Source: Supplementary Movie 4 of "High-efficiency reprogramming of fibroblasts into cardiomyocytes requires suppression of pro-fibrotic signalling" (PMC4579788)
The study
The authors use retroviruses to force mouse embryonic fibroblasts (MEFs) to express four cardiac transcription factors, GATA4, Hand2, Mef2C and Tbx5 (GHMT). They test how pro-fibrotic signalling, including the TGF-β and ROCK pathways, affects conversion into cardiomyocyte-like cells. Spontaneous contraction is one of their readouts.

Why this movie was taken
It shows one condition, GHMT-infected MEFs treated with A83-01, a small-molecule inhibitor of TGF-β signalling (0.5 µM in the matching counts), at about 3 weeks. It is a single panel of living cells in culture, filmed at 25 °C with a CCD camera on an inverted microscope. The image is greyscale transmitted light (it looks like phase contrast), with no fluorescent marker, so no colour reports cell identity. The black strips at the sides are borders. The clip has 68 frames; the frame interval, real duration and scale are not given, and there is no clock or scale bar.

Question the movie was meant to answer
Do any cells in this field contract on their own, and if so which ones, and with what pattern in space and time?

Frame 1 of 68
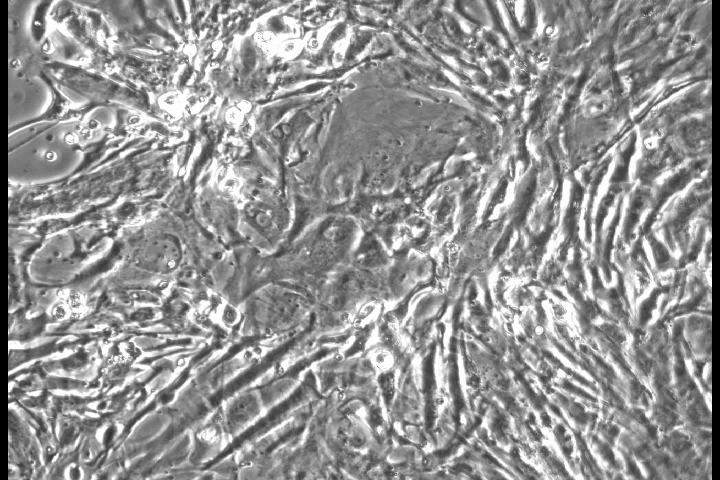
This culture began as embryonic fibroblasts, and about three weeks of forced GATA4, Hand2, Mef2C and Tbx5 expression should have pushed a fraction of them toward a cardiac programme while A83-01 blocked the TGF-β type I receptor. In other work, TGF-β signalling drives fibroblasts toward a contractile-scar, myofibroblast state, with stress fibres and matrix genes that probably compete with the cardiac programme.

A beating cell needs more than cardiac gene expression: ordered sarcomeres, a membrane that depolarises, and calcium that rises and is cleared again each cycle. Fibroblasts can pull, but slowly and steadily, so brief, repeated shortening with relaxation would separate cardiomyocyte-like cells from their neighbours. Junctions could pass the beat between cells, or passive neighbours could simply be tugged.

Here the cells form a crowded, mixed layer. Spindle-shaped cells lie in aligned bundles, as confluent fibroblasts do, around broad, thinly spread cells with visible nuclei and granules. Rounded, refractile bodies are probably dying or loosely attached cells. Elongated cells lie parallel in the lower part of the layer, but shape alone cannot show which are reprogrammed, and phase contrast resolves no clear striations. One frame cannot reveal contraction, so this is the reference position for judging any later shortening.

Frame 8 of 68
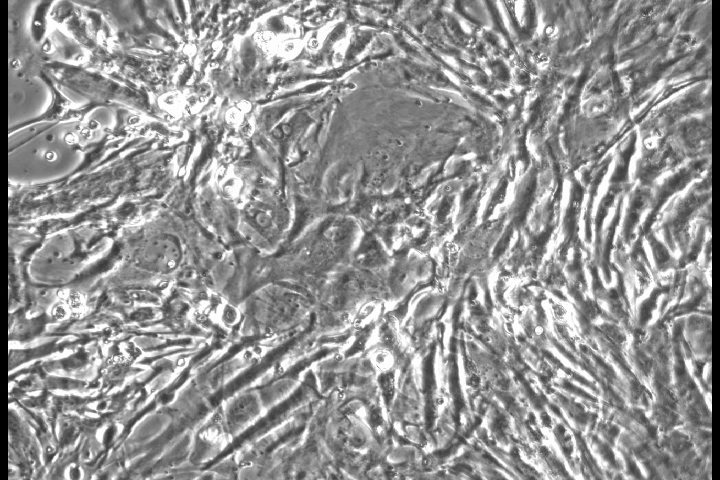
Several cells are already beating, independently. The largest contraction is in a long granular strip, one large cell or a few tightly joined ones, that runs from the big flat cells at the edge of the layer to the brightest knot of rounded bodies. Around frames 3 to 4 material on both sides converges on its middle. The zone of shortening then travels, so by frame 8 it has reached the end nearest the flat cells while the middle is being let go. A whole-cell beat would shorten everywhere at once; a moving zone suggests calcium release spreading along poorly synchronised myofibrils, which is a guess because no calcium signal is shown.

A dark spindle flanks the strip and shifts only slightly. On its other side a thin cell twitches at frame 3 and has returned by 5, too fast and reversible for fibroblast pulling. A compact granular cell among curved spindles across the layer shortens at 4 and 7, and a granule-filled cell in a fan of thin spindles moves at 4 and 6. Their different timing argues against one tug or a shift of the whole culture.

The bright contents in the wedge between two lower spindles only slide slightly, with no shortening of a cell around them.

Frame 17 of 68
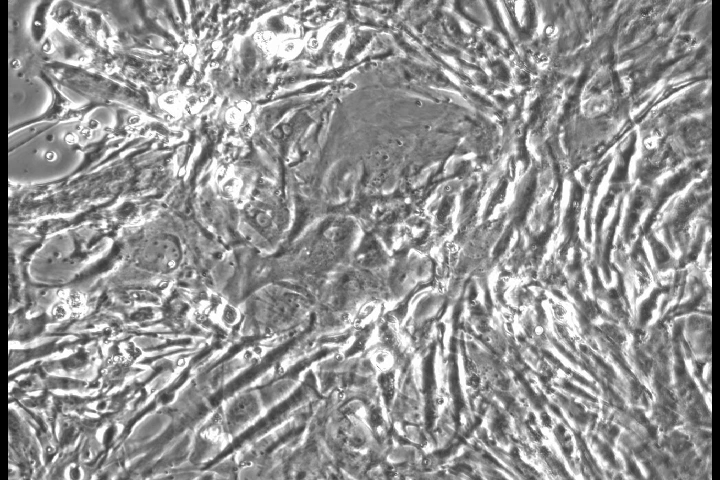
The granular strip completes one beat and makes another. It is close to rest at frames 9 to 10, then its middle shortens again around 11 to 12, first on the side toward the refractile knot. By 15 to 16 shortening has moved to the part nearer the flat cells, and at 17 most of the displacement has been released. Contraction, release and repetition in the same place are what slow actomyosin pulling would not easily give, and they make this strip a convincing beating, cardiomyocyte-like unit.

The thin cell across the dark spindle twitches once more at 14, pulling its two ends toward its middle, and is relaxed by 16. Its beat lasts two to three frames, against about six for the strip, so the two probably have separate excitation or calcium clearance. The compact cell among the curved spindles fires about every third frame, most strongly at 10 and 13. The granule-filled cell shortens around 11 and 15.

No common beat reaches these cells, although other work on a TGF-β receptor inhibitor reported groups of reprogrammed cells beating in unison (PMC3935923). The wedge site keeps sliding a little without relaxing, so it did not recover from a contraction.

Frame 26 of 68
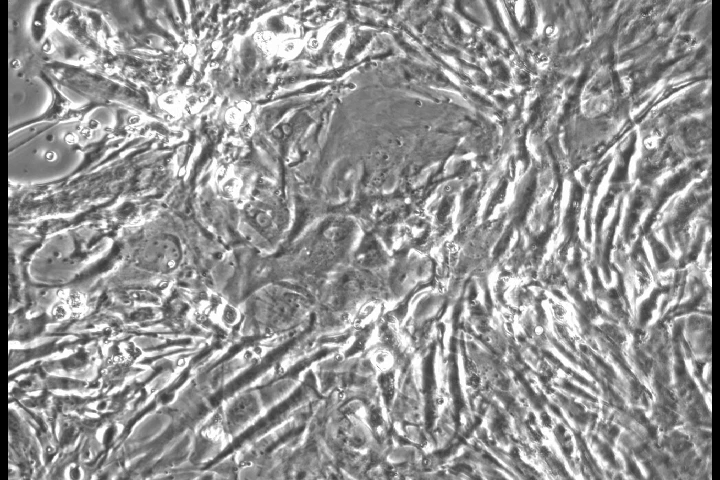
The granular strip rests and then contracts more strongly than in its two earlier beats, so the layer is not in a quiet spell. Its contents barely move from frames 19 to 22. At 24 both sides pull toward the middle, the displacement peaks at 24 to 25, and by 26 the shortening is moving toward the end nearest the flat cells. A longer rest before a stronger beat would fit fuller calcium stores and recovered channels, though one pair of beats cannot establish that.

The two fast cells behave differently. The compact cell among the curved spindles and the granule-filled cell in the thin fan keep twitching every few frames until about 22 to 23, then both fall nearly silent by 26. They lie far apart with unmoving cells between them, so their joint stop may be coincidence; a shared change in their surroundings is possible but not shown. Bursts followed by silence are common in immature pacemaking.

The thin cell beside the dark spindle gives no twitch after 16. The strip beats without it, so the dark spindle is not passing a mechanically effective beat from one to the other. The wedge site again shows no shortening.

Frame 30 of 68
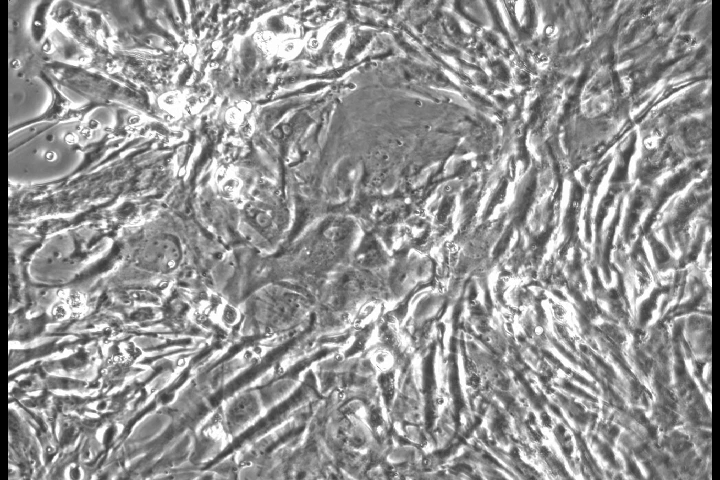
The granular strip finishes its strong beat as the zone of shortening runs out to the end nearest the flat cells at frames 28 to 29. A second, smaller shortening appears in its middle at 30, before the strip has fully settled. Such an extra, local contraction is what uneven calcium release could produce; in modelled atrial cells, sites rich in release channels start spontaneous calcium waves (PMC6107030). Whether that applies here is a guess.

Both fast cells and the thin cell stay silent. Near the ring-shaped rounded cell at the far end of the long lower spindles, a small region shifts at 28 to 29 and largely recovers at 30, possibly a weak twitch.

The refractile cluster beside the broad cells also changes, but not as a contraction. Hazy bright patches there, over the broad cell, over the wedge between the spindles and over distant bundles move in shared steps at these frames, while the nuclei and cell edges beneath keep their places. That is probably loose material lying above the layer and casting moving halos. It removes both the wedge and this cluster as good candidates for beating.

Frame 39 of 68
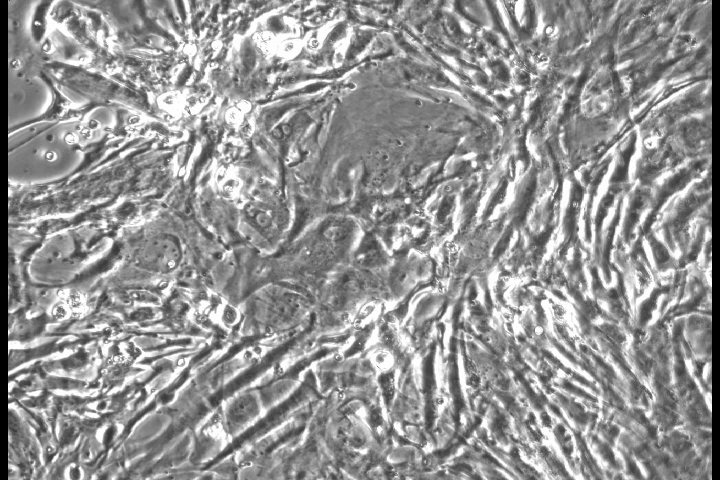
The granular strip goes through a real rest and then starts a beat from a different place. It is almost motionless from frames 32 to 35, which gives a clear relaxed shape. Shortening begins at 37 to 38 in the part nearer the flat cells and appears in the middle at 39, on its way toward the refractile knot. The earlier beats began in the middle and ran mainly the other way, so the starting site is not fixed. That is unlike a beat fired together by one action potential, and probably reflects several sites able to start calcium release within poorly organised cytoplasm.

The thin cell across the dark spindle ends its long silence with a twitch at 35 to 36, again drawing both ends inward, and has relaxed by 37. It shortens just before the strip does, but its earlier twitches held no steady lead or lag, so this does not show conduction. A narrow cell where the aligned bundles meet makes a small, brief shortening at 37.

The two fast cells remain silent. The hazy patches at the wedge and refractile cluster keep sliding together over fixed cells, with no contraction in either place.

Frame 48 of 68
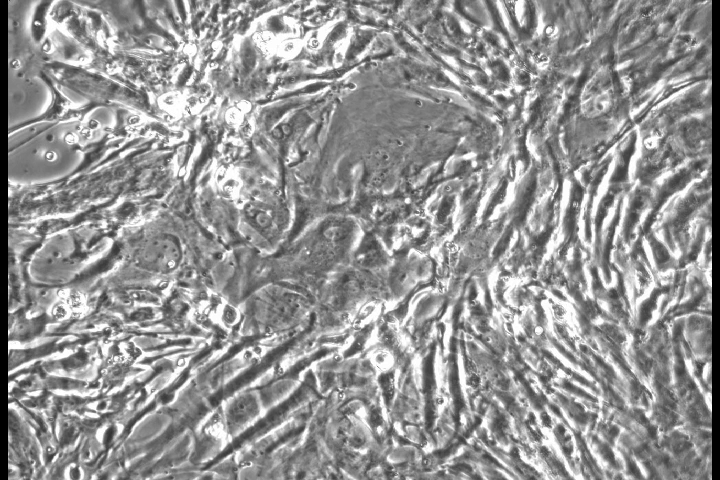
The granular strip carries its contraction through to the end beside the refractile knot at frames 40 to 41 and relaxes by 43. Only a small, local shortening follows at 44, and another full beat begins in its middle at 48. The local event suggests that contraction can start without spreading, as expected if excitation or calcium release is patchy.

The thin cell beside the dark spindle makes its largest movement at 43 to 45, but this time it is displaced mainly as a whole toward the big flat cells. In its other twitches its ends came together. A neighbour may therefore be pulling it, or it may have shortened from its other end; the strand beside it also moves, at 42. It is back in place by about 47, so this is a reversible event and not migration. The narrow cell where the bundles meet shortens at 44, and the small region by the ring-shaped rounded cell moves at 48.

These timings overlap without locking. Much of the surrounding spindle layer, like the broad cell, holds still and may be unconverted or non-contractile. The wedge contents continue one-way sliding in step with distant hazy patches, not remodelling of one cell.

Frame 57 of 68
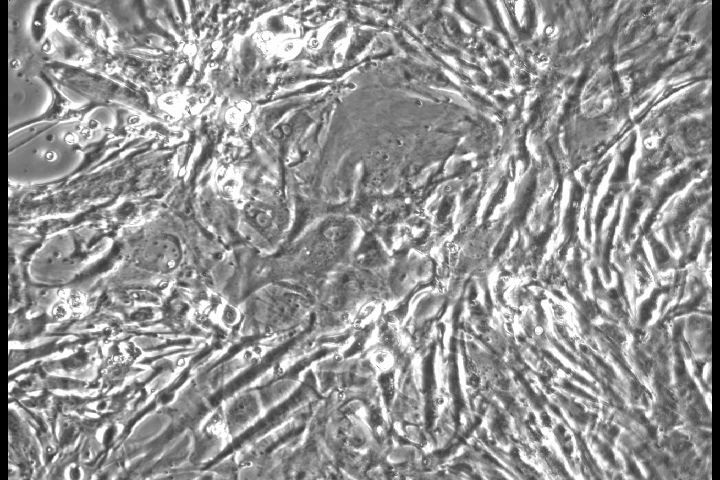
The granular strip makes another full, travelling contraction, so completed beats are clearly present. Shortening starts in its middle at frames 48 to 49, moves to the side nearer the flat cells by 51, and reaches that end at 52 to 53. The middle is already lengthening while the end shortens, and the strip is nearly relaxed by 56. The sequence takes several frames to cross one strip, so the spread is slow in relation to the beat. Calcium-driven release passing between sites, helped along by 25 °C, is a plausible cause; electrical conduction would normally excite a single cell almost at once.

The narrow cell where the bundles meet shortens again at 55, about eleven frames after its last beat. A small area at the lower edge of the broad cell moves around 56, while most of that cell remains still. The thin cell beside the dark spindle and the two formerly fast cells are silent.

The bright patches over the wedge, the broad cell and the refractile cluster take a shared step around 51. That common motion over unmoving outlines fits drifting material above the layer better than cytoplasmic flow in each site.

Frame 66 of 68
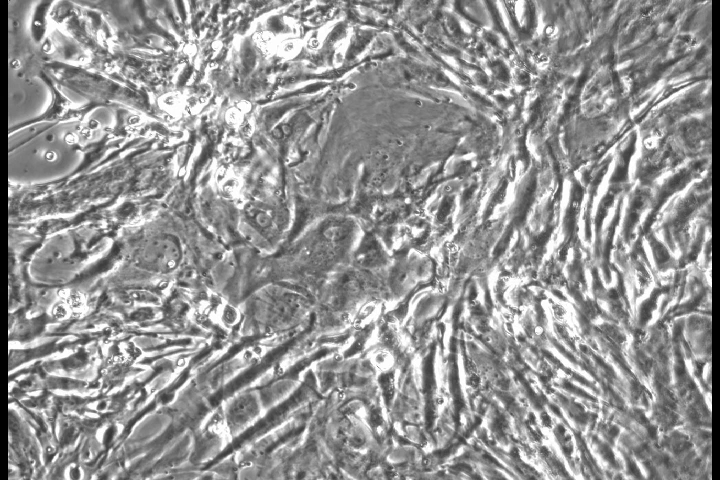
The granular strip gives a weaker beat that stays in one half. Shortening appears at frame 58 on the side toward the refractile knot, shifts further that way at 59 and is gone by about 61, while the end nearest the flat cells hardly moves. The strip then rests through 65. A contraction that starts and fades part-way along suggests spread can fail, perhaps because part of the strip is still refractory or its contractile material is sparse; the movie does not report which.

The narrow cell where the bundles meet shortens at 63 to 64, about nine frames after its last beat, so it has become fairly regular. The small region by the ring-shaped rounded cell moves and mostly recovers at 61 to 62. The thin cell and the two formerly fast cells remain silent.

The changing streaks in the refractile cluster are not a twitch. They step forward at 59 to 60, when the hazy patches over the wedge, the broad cell and distant bundles also step, and then keep the new position instead of relaxing. The nucleated cell and strand under them stay fixed. This site and the wedge are therefore poor evidence for contractile cells.

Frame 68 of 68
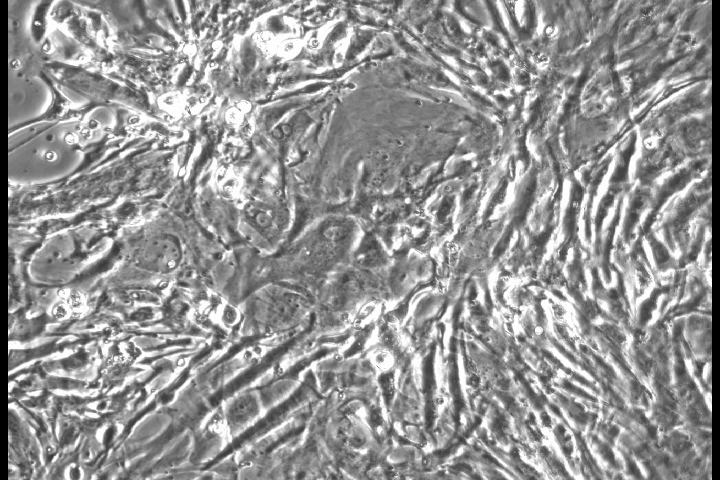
The clip ends in mid-beat. The granular strip is still at frame 66, then begins to shorten at 67 and is further displaced at 68, with the shortening centred in the part nearer the flat cells. Its middle is drawn toward that end, the opposite of the usual first movement, so this beat starts from the less common side. Relaxation is not seen because the recording stops.

This is the strip's seventh beginning in the clip, usually nine to fourteen frames after the one before. With six contractions followed by release, it meets the test of spontaneous, repeated beating, though with an uneven rhythm and a shifting origin. The thin cell, the narrow cell at the bundle junction and the two formerly fast cells are quiet now, yet each shortened and relaxed earlier at its own pace. These are contractile units with no shared rhythm.

The wedge and refractile cluster show no beat. Beating reports working excitation, calcium handling and myofibrils in some cells; it does not measure how many cells converted. One treated field without a control also cannot show what blocking TGF-β signalling contributed.

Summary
Forced GATA4, Hand2, Mef2C and Tbx5 can turn on cardiac genes in fibroblasts, while A83-01 blocks TGF-β signalling that, in other work, favours the myofibroblast state and hinders conversion (PMC3935923). At about three weeks this layer mixes still spindles and broad cells with several contractile ones.

The strongest beater is a long granular strip between the big flat cells at the edge and the brightest refractile knot. It begins to shorten near frames 3, 11, 23, 37, 48, 58 and 67, and the first six are followed by release. The shortening travels along it over several frames, usually from the middle, but the starting site and direction vary. A thin cell across a dark spindle twitches at 3, 14 and 36, and is displaced at 43 to 45. Two distant cells twitch every few frames, then fall silent around 24 to 26. A narrow cell where bundles meet shortens weakly, at 37, 44, 55 and 64 in the later part. Bright patches over the wedge and refractile cluster drift one way over fixed cells and are not beats. Real durations are unknown.

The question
Yes: some cells in this field contract on their own. The clearest are the granular strip, with gaps of about eight to fourteen frames between beats, and the thin cell, with brief, irregular twitches. The compact cell among curved spindles and the granule-filled cell in the thin fan beat fastest, then stop. The narrow cell at the bundle junction and a small region by the ring-shaped rounded cell are weaker candidates. Each keeps its own timing and no wave crosses the layer; the only travelling contraction is within the strip. The fastest rates could be misread because they are close to the frame interval. The movie alone does not show that A83-01 caused the beating: the paper's movie of GHMT cells without the inhibitor is also presented as showing beating.

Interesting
First, the strip's shortening travels slowly, changes origin and once stays in one half. This could be calcium waves in a single immature cell, where uneven release channels can set starting sites and slow the wave (PMC6107030), or handover between joined cells. I am confident of the travel, not of its cause. Calcium and voltage imaging with a membrane dye would separate these.

Second, two fast beaters far apart go quiet at nearly the same time. This could be coincidence, intermittent pacemaking, or a response to a shared change such as cooling. The silence is clear, the link is not. Longer recordings at 25 and 37 °C, with pacing, would test it.

Third, the strip and the thin cell beat on opposite sides of a dark spindle that scarcely moves, without a fixed lag. The spindle may be an unconverted cell that fails to couple them, or a coupled cell without working sarcomeres. The lack of locking is clear over few beats. Dye transfer, connexin 43 and α-actinin staining of the same field would help.

